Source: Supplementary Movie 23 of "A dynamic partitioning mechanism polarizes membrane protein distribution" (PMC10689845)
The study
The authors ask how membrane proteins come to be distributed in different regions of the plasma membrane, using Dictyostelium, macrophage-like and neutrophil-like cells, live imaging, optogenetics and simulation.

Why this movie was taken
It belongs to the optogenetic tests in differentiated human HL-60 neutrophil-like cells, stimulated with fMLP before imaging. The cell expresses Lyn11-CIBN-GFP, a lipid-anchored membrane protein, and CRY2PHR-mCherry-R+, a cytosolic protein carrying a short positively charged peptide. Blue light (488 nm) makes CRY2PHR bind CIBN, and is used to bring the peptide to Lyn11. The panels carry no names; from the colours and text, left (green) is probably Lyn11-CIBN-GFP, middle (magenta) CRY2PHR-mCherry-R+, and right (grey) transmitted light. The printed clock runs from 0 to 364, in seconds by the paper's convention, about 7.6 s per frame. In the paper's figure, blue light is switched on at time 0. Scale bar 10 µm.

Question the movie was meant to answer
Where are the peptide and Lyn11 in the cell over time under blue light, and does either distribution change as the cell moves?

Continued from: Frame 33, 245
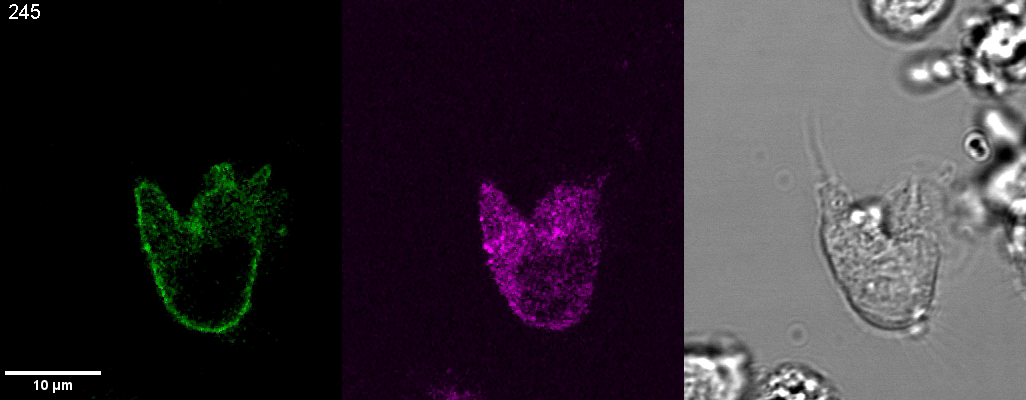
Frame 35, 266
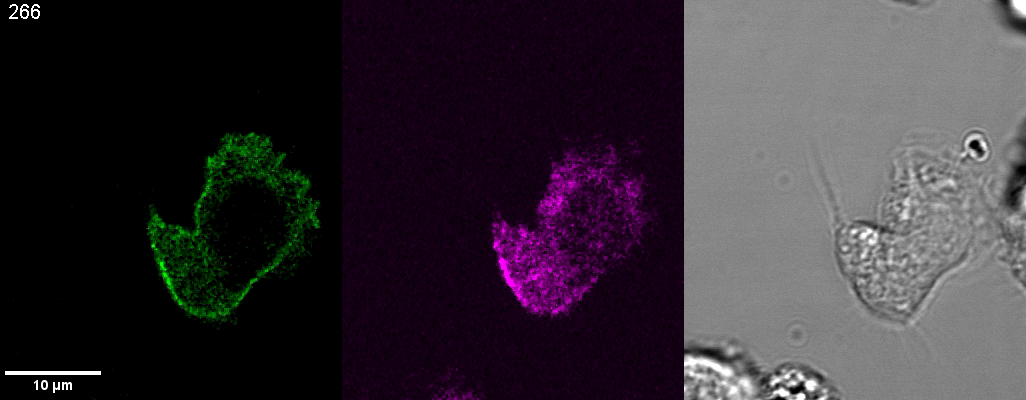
The cell commits to its new front and moves its contents into it. The lobe advances about 3 µm at a fairly steady pace and broadens mostly by clock 259. The old tail tip draws in by about 3 µm, lengthening the fibre behind it, while the old-front end lags, moving 1–1.5 µm. The Lyn11-free central area, probably the nucleus, shifts about 6–7 µm into the lobe, as actin-driven protrusion with myosin contraction behind could produce.

The peptide now fills the rear pocket vacated by that area, and from 259 forms a bright rim along the outer flank from old tail to old front. Lyn11 lines this flank too, but also the opposite rear side, where peptide has no comparable rim. This favours recruited peptide being selectively retained at the new back, although thick cytoplasm contributes and peptide still enters the front, fading at its edge. Lyn11 still reaches that edge.

The refractile bodies now lie within the old tail's outline, so they are more probably granules or vacuoles there than the strand's bead.

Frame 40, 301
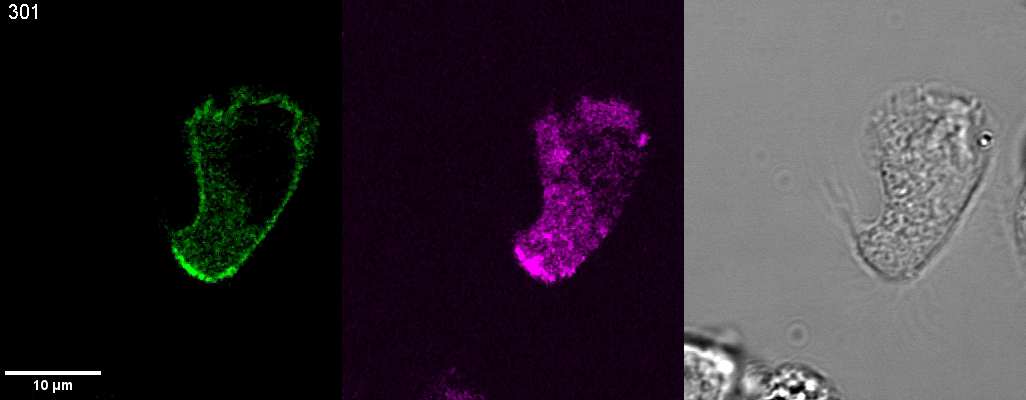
The cell is now a compact, directed crawler with a clear back, and both proteins gather there more strongly than in its first tail. The rear draws in about 1.3 µm in the first step, then 0.6–0.9 µm per step, while the front quickens from roughly 0.7 to 1.1 µm. The cleft opens into a shallow flank and the tail narrows, leaving retraction fibres, as myosin contraction would produce.

From 273 the peptide rim shortens into an intense rear crescent, thickening into a patch at the tail corner by 301. Lyn11 brightens along the same crescent, from about 2.1 to 2.6 times its level around the rest of the cell, compared with about 1.7 times along the first knob. It still lines the long flank, where peptide stays weak, and thinly outlines the front. This is the best evidence yet that R+ carries Lyn11 rearward, and it supports the slow redistribution suggested at 245. Compressed or folded tail membrane could also brighten both.

Polarization is incomplete: peptide still fills cytoplasm ahead of the probable nucleus. A new peptide spot at the front corner coincides with a refractile particle, so it may be autofluorescence or contact-related accumulation.

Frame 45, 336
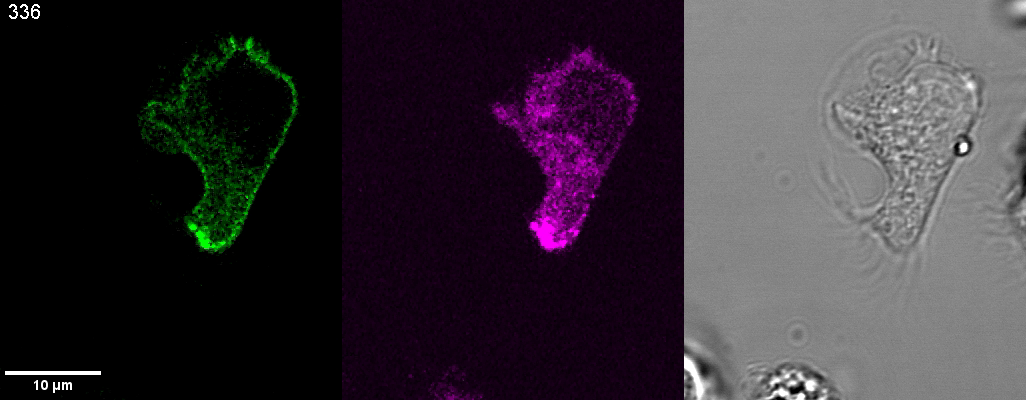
The cell is still crawling forward in a strongly polarized state. Its tail advances steadily at about 0.6–0.7 µm per step and the front at roughly 1–1.5 µm, so the cell lengthens while the tail narrows, probably under myosin contraction. From clock 322 a side lobe grows near the front and has expanded several µm by 336, within a thin veil seen in transmitted light. This fits renewed Rac-driven protrusion there.

The rear crescent condenses onto one side of the shrinking tail tip, where peptide and Lyn11 stay bright together. That persistence through five steps of travel strengthens the case that R+ holds Lyn11 at the back, though compressed membrane could still add signal. Lyn11 also lines the outer flank and front edge, so only part of it has relocated. Peptide ahead of the probable nucleus thins to a narrow band, yet some enters the side lobe. In the outer veil both proteins are weak, so peptide loss there does not show selective exclusion.

The peptide spot noted at 301 reappears beside the refractile particle on the flank at 322 and then fades, so it goes with the particle, not the front.

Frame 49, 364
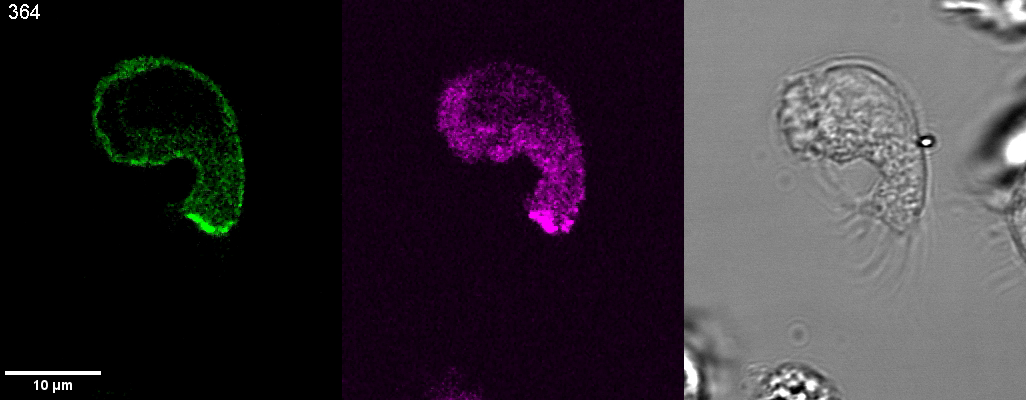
The cell turns its front into the side lobe, bending into a hook around its tail. After clock 343 the lobe extends about 4 µm in three steps, while the older front gains only about 1 µm and then, from 350, draws in by nearly 3 µm. The probable nucleus swings 7–8 µm toward the lobe as the outer flank curves in. Rac-driven actin probably now favours the lobe. The tail follows more slowly, about 0.4 µm per step.

Peptide fills the lobe by 350–357, but as diffuse cytoplasm: Lyn11 outlines the lobe and old front crisply, while peptide simply rises inward from the old front's edge with no rim. The outer flank keeps a thin peptide band just inside its Lyn11 line to about 357, then cytoplasm beside it fills in; this may be recruited peptide on the sides or thin cytoplasm beside the nucleus. The clearest membrane-like signal is the tail crescent, where Lyn11 is also brightest, at nearly three times its level elsewhere. Both hold there through the turn, although peptide splits into two patches by 364. This supports rearward retention of recruited peptide with a subset of Lyn11, though compressed tail membrane could still contribute and much Lyn11 remains elsewhere.

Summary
This fMLP-primed neutrophil-like cell went through two rounds of polarity. Its inner leaflet carried Lyn11 throughout, while R+ peptide began mostly in the cytosol (clock 0) and rose along the outer-side membrane within 14–21 s. To about 161 the cell crawled on a broad lamellipod, probably Rac-driven, and drew its rear into a knobbed uropod, probably by myosin contraction. Peptide filled the knob at about twice its body level and also formed a rim on the knob's outer side; Lyn11 was about 1.7 times brighter on that line than elsewhere. The lobe then met a neighbouring cell (161–168), the front collapsed (168–203) and the cell rounded up by 217. A new front grew beside the old tail by 231–245, and the former front became part of the rear. From 273 both proteins gathered in a sharper rear crescent, which persisted as the cell crawled and then turned into a side lobe (343–364). In other work, protrusions lose anionic lipid and backs keep it, and a charged surface is enough to send the Dictyostelium protein Teep1 to the rear [PMC8855053]; a positively charged peptide could be sorted the same way.

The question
The movie answers partly. Peptide starts cytosolic, Lyn11 around the perimeter. Peptide is rear-biased through 63–168, partly as a rim on the membrane and partly as a filling that thick cytoplasm could explain; thin sheets are poor in it. At 245 peptide enters the new front and is not enriched at the new rear. From 273 to 364 a tail crescent holds both proteins, with Lyn11 two to three times its level elsewhere, so peptide and probably a subset of Lyn11 shift to the back as the cell moves. In a companion HL-60 movie (Supplementary Movie 24), whose peptide is not identified on screen, Lyn11's brightest stretch is only about 1.3 times its perimeter median. Much Lyn11 still outlines the flank and front, and much peptide stays cytosolic. Without a pre-light sequence, an identified uncharged peptide or an independent membrane marker, compressed tail membrane and normal polarity remain alternatives. CRY2 clustering is another: recruitment to a membrane amplifies it and positive charge at its C-terminus promotes it [PMC5601944].

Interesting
First, the cell built its new front from the shoulder beside its uropod (217–245), so rear identity was reversible. The old front collapsed just after touching a neighbour. The order is clear; whether contact, recruited R+ or fMLP caused the collapse and reversal is unknown. Rac and myosin reporters in isolated and touching cells, with R+ and uncharged peptide, would test this.

Second, Lyn11 rose with peptide in both tails, but more in the second (2–3 times, against about 1.7). Sorting may need minutes of recruitment, or a newly formed back. I am moderately sure of the difference, not its cause. Light given at different stages of polarity, with photobleaching or single-molecule tracking in the crescent and an independent membrane marker, would separate trapping from folding or clustering.

Third, retraction fibres carried Lyn11 with no detectable peptide at 84 and only a trace at 91–140, usually about a tenth of a unit per unit of Lyn11 against 0.6–0.75 along the body edge, where cytoplasm adds to it. The thin leading sheet was similarly poor, so both may simply hold little peptide, or both may exclude the complex; green-to-red bleed-through could supply part of the trace. Peptide-to-Lyn11 ratios along fibres and sheets, against an uncharged control, would test it.

